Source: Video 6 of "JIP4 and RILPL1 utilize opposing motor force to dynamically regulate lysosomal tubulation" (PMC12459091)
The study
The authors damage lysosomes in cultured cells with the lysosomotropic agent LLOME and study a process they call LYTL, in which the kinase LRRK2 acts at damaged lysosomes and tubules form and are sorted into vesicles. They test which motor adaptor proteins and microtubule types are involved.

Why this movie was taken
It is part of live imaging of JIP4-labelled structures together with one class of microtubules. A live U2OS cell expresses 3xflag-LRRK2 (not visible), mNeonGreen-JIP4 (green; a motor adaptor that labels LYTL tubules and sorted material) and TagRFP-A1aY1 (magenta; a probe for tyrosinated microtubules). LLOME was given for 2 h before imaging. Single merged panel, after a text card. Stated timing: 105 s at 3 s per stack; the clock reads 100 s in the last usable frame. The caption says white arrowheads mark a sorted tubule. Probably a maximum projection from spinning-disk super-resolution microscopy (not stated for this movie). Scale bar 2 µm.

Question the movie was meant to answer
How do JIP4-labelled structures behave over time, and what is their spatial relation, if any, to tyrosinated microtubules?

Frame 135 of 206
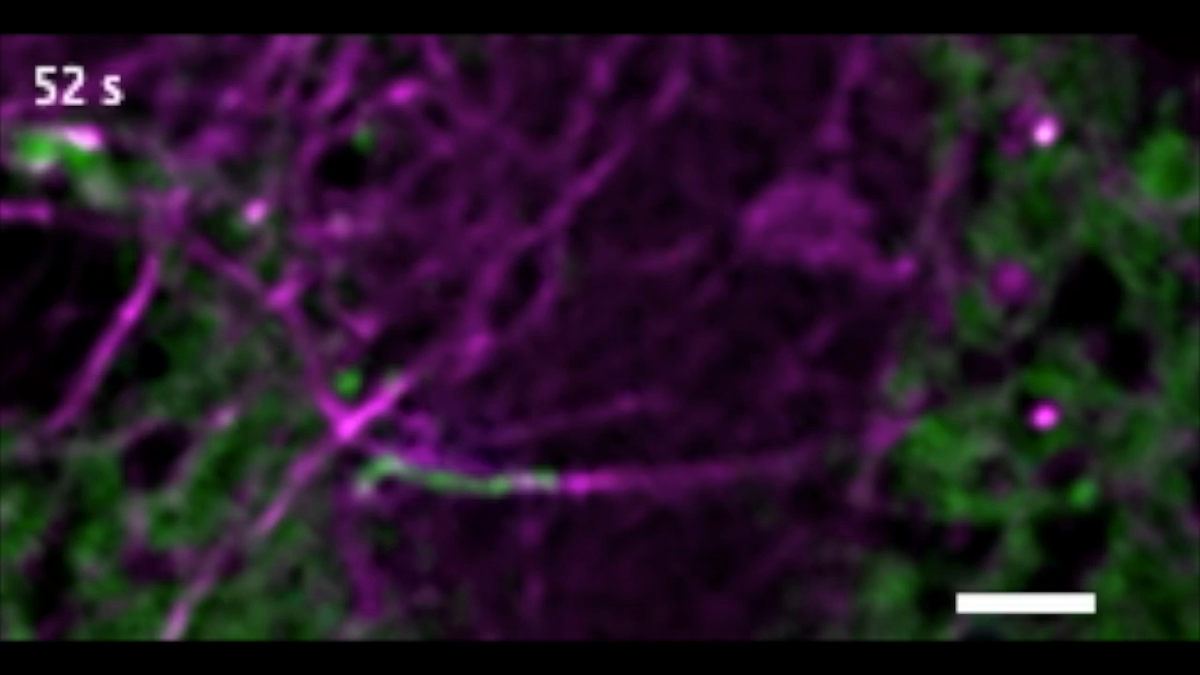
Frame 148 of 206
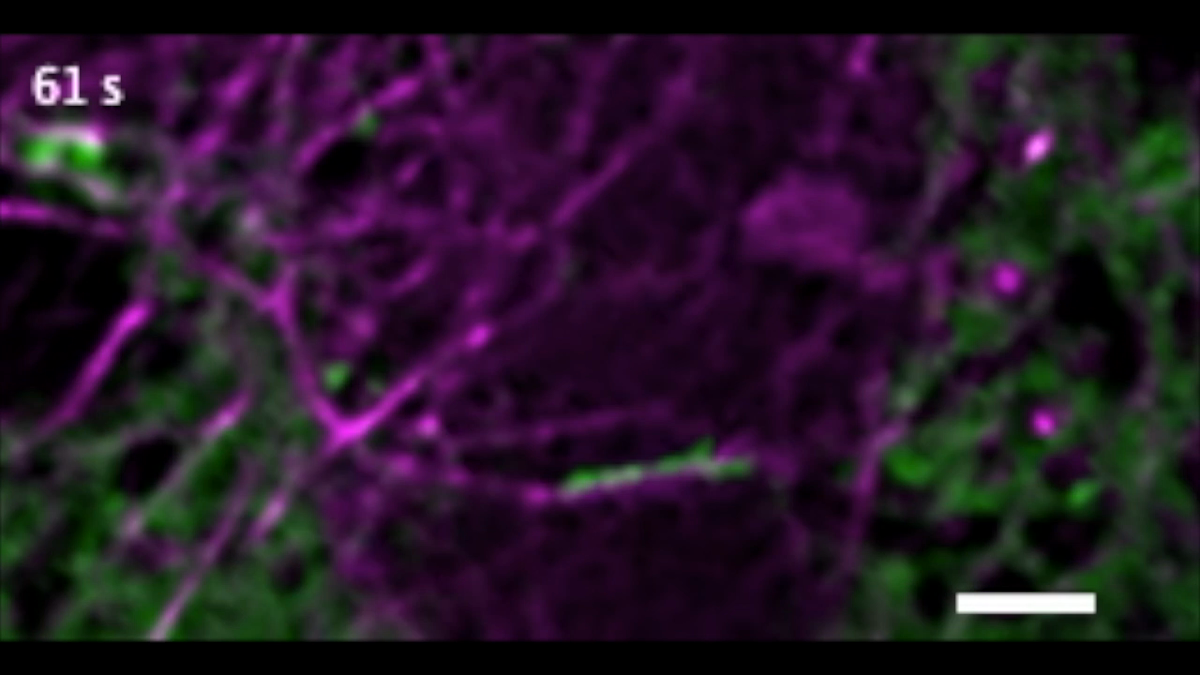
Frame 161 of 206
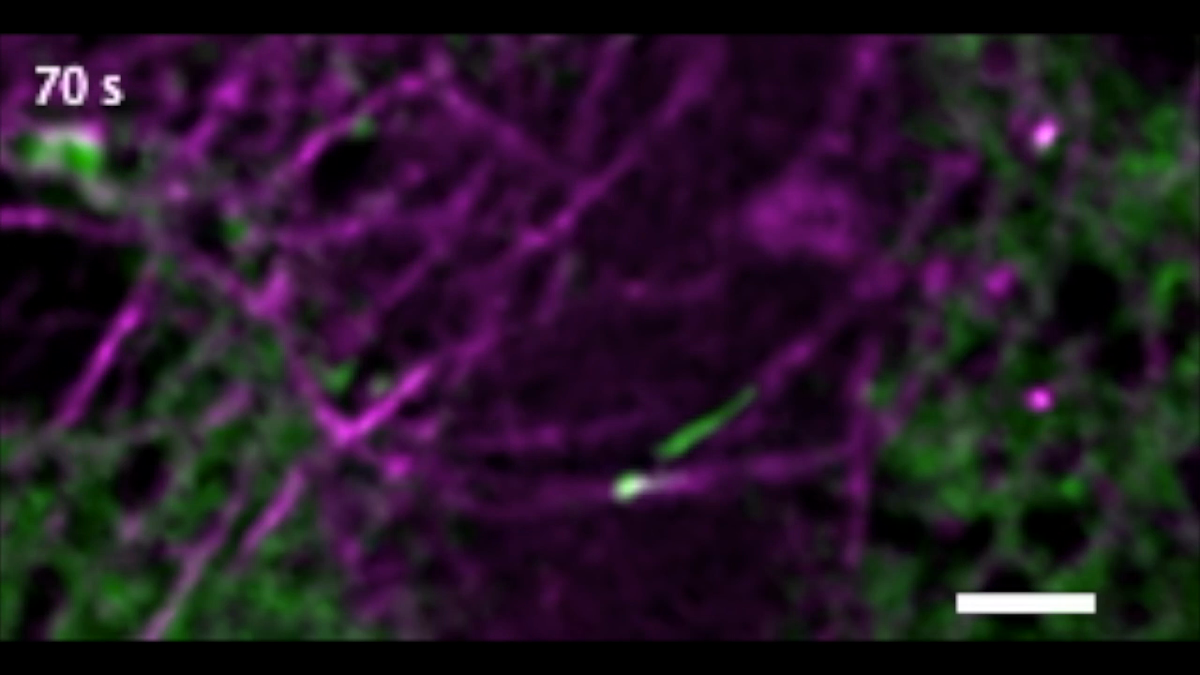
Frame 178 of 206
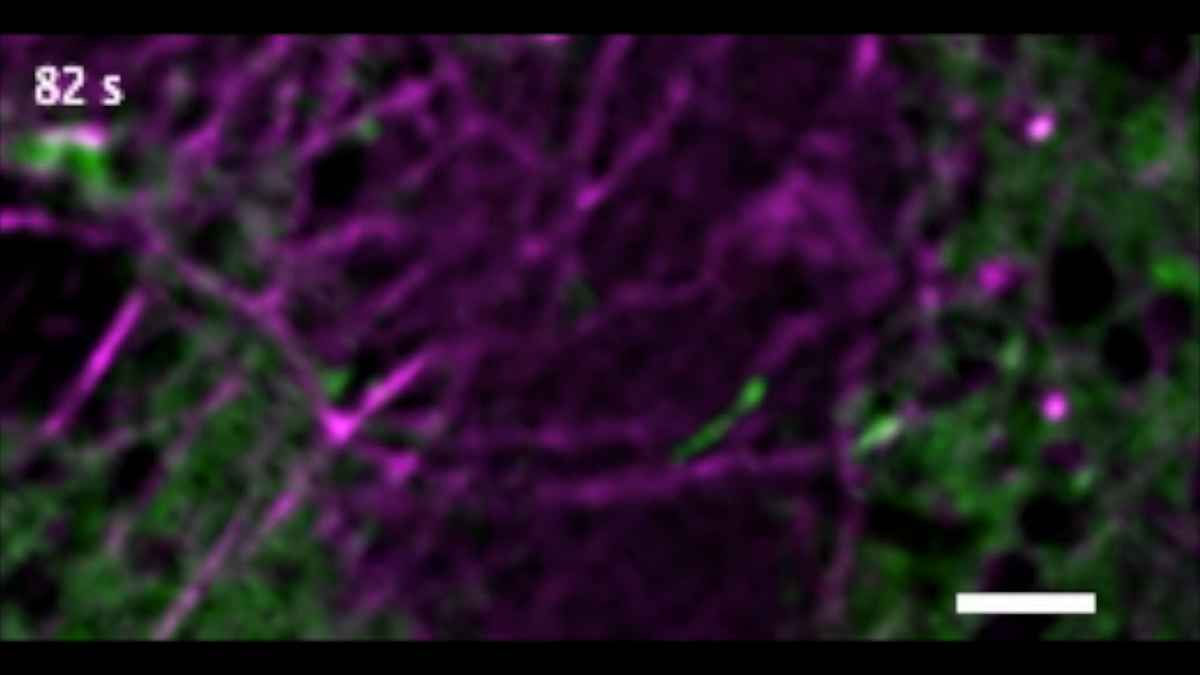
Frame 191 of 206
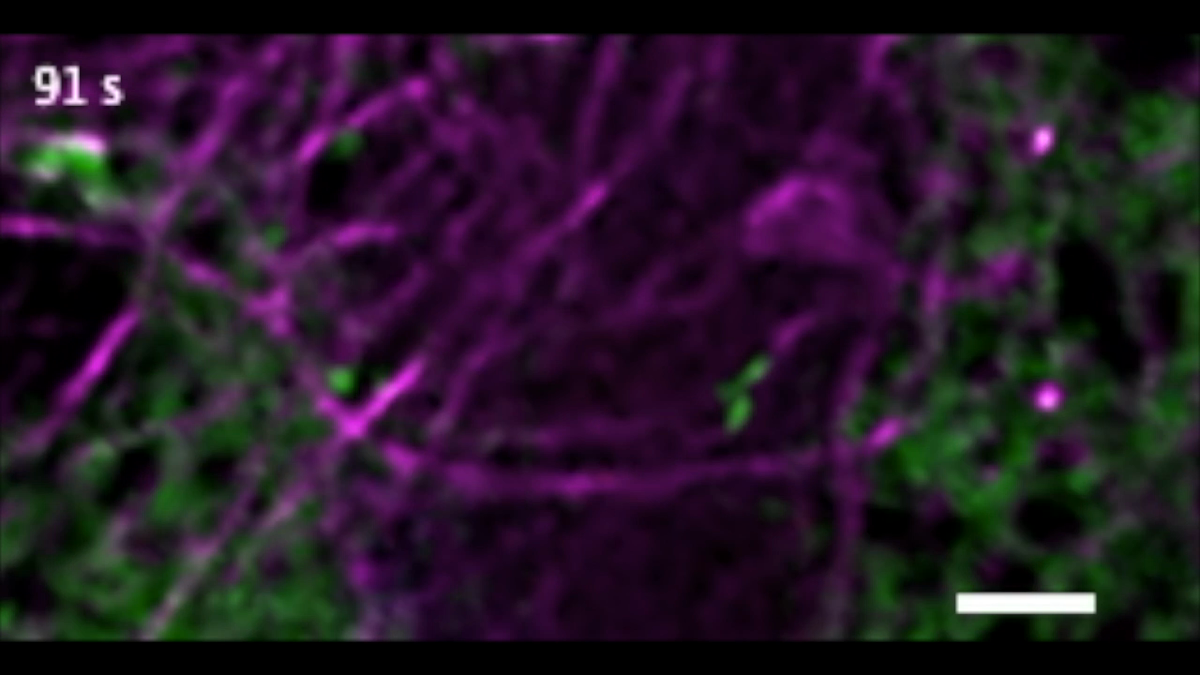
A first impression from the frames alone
The carrier divides while its front changes track, with final separation perhaps delayed until 76-82 s. At 64 s the front forms a V and a gap separates it from the rear. At 70-73 s a rod on the oblique line and a compact body on the original line look separate. At 76 s the body is again a hooked tubule nearly touching the rod's stem, and by 82 s the pieces are far apart. Division of already sorted material at a change of track suggests that motors pulling on two microtubules could supply the tension for fission. The near-contact at 76 s also allows a JIP4-poor neck to have survived for over 10 s, or a brief re-contact. Division is well supported; its cause and exact time are inferred.

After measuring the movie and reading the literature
A free lysosome-derived tubule splits while changing microtubule tracks
One tubule that had already broken away from a damaged lysosome splits in two as its front bends from one microtubule onto another; the split is visible by 64 seconds and the pieces look clearly apart by 73 seconds, but whether the track change caused it is untested.

The tests that would settle the cause could not be run: a membrane label, z data, and fission rates at crossings against single tracks. What can be counted does not favour a strong claim: two divisions at a track change against at least four episodes, judged by eye, in which a carrier spans or changes filaments intact.

When lysosomes are damaged, LRRK2-expressing cells draw out tubules that break off and travel along microtubules. Here one free carrier, labelled by the adaptor JIP4, runs along a tyrosinated microtubule, apparently over the nucleus. The first reader reported that it divides as its front changes track, perhaps with a link lasting to 76-82 s.

The division is real, for this one carrier. The movie has 34 regular stacks. Up to 61 s the ends are joined by signal well above background (61-100 on the 8-bit scale from 37 s); at 64 s the value is 15, within the upper tail of empty nucleus. The gap is 467 nm, twice the optical width, and total signal barely changes across the split (369 to 354), though it falls a further 18% by 79 s. Dim stretches had appeared earlier without fission, but none so deep. A spur beside the future gap appears at 61 s; the front then forms a V across two filaments and by 67 s lies on the oblique line.

Late separation is weaker. At 73 s there is background over 883 nm. At 76 s the pieces return to within one optical width, and the signal between them (40) exceeds the background null but not what two halos can give. Renewed proximity is the simplest reading; a JIP4-free neck or short re-fusion is not excluded. Fissioned pieces also meet and part in Video 5.

A second free carrier parts at a filament junction in Video 4 (by eye), one of four movies opened. Two-track pulling is at most a possible contributor; chance or another fission machinery is somewhat likelier.

The paper already pictures the event: Fig. 8E puts an arrowhead on each piece at 64 and 73 s, while the text speaks only of a fissioned tubule travelling. Its Discussion, prompted by a reviewer, suggests opposing forces favour fission. For endosomes, runs ending at crossings and motor tension linked to fission are reviewed knowledge. What remains is a modest new instance: a released carrier of this pathway dividing again at a track change.

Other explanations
1. A JIP4-poor neck survived to 76-82 s (~15%). For: 76 s level 40 is above the null maximum (18) and at the top of the halo range; the hook points at the rod's stem; the same carrier at 43-46 s has a dim stretch (ratio 0.40-0.54) yet stays one, on bright cytoplasm. Against: background over 883 nm at 73 s. Needed test, a membrane label, cannot be run.
2. Brief re-fusion at 76 s (~10%). For: body 162 to 136 and rod 130 to 157 from 73 to 76 s. Against: a similar opposite change at 64-67 s (rod 190 to 159), body near saturation, gap of one optical width.
3. Two carriers overlapping from the start (~4%). For: projection. Against: one continuous object at 37-61 s that bends and moves as a unit. Z data, which would decide it, are not available.
4. Division unrelated to tracks, coinciding with a bend (~60% as to cause). For: dense filaments, and at least 4 unbroken spanning or switching episodes against 2 divisions. Against: the gap borders the spur at the right stack, and the Video 4 case.
5. Splice, drift or focus artefact: rejected for the split itself (regular stacks; neighbours steady by eye).

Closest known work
Nearest: PMC12459091 (opened; source): pictures this division in Fig. 8E and suggests opposing motor forces for tubule fission. Left as new: the second division coincides with a track change, and the pieces come close again at 76 s.
PMC4071412 (opened): review; endosome runs end where microtubules cross, and abrupt motility changes are likely to raise tension linked to fission; its reference list includes Soppina 2009 on motor tug-of-war and endosome fission (not opened). Same idea, different organelle; this leaves only a new instance.
PMC11188082 (preprint, opened by word search): same omission in the passages seen.
PMC4021352 (opened): motor tension aiding scission. PMC7156633 (opened): kinesin-1 and microtubules needed for endosomal tubule scission. PMC9845747 (opened): tug-of-war review; no crossing-linked fission in the passages seen.
PMC5412567 (abstract only): ER contacts, spastin and IST1 drive endosomal tubule fission, a rival mechanism.

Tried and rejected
Intensity transfer at 76 s as evidence of continuity: rejected, no larger than other changes and body near saturation. Integrals at threshold 70: tight crop clipped the rod, replaced by; the fragments they show are reported as evidence against. Checks failed on a coding error. A bridge at 64-70 s: 64-67 s within the null range, though in its upper tail; 70 s above the null but within the halo range. Not run: crossing-versus-single-track fission rate (too few events), measured connectivity in Video 4, membrane label, z data. No tool calls remained at the final check.

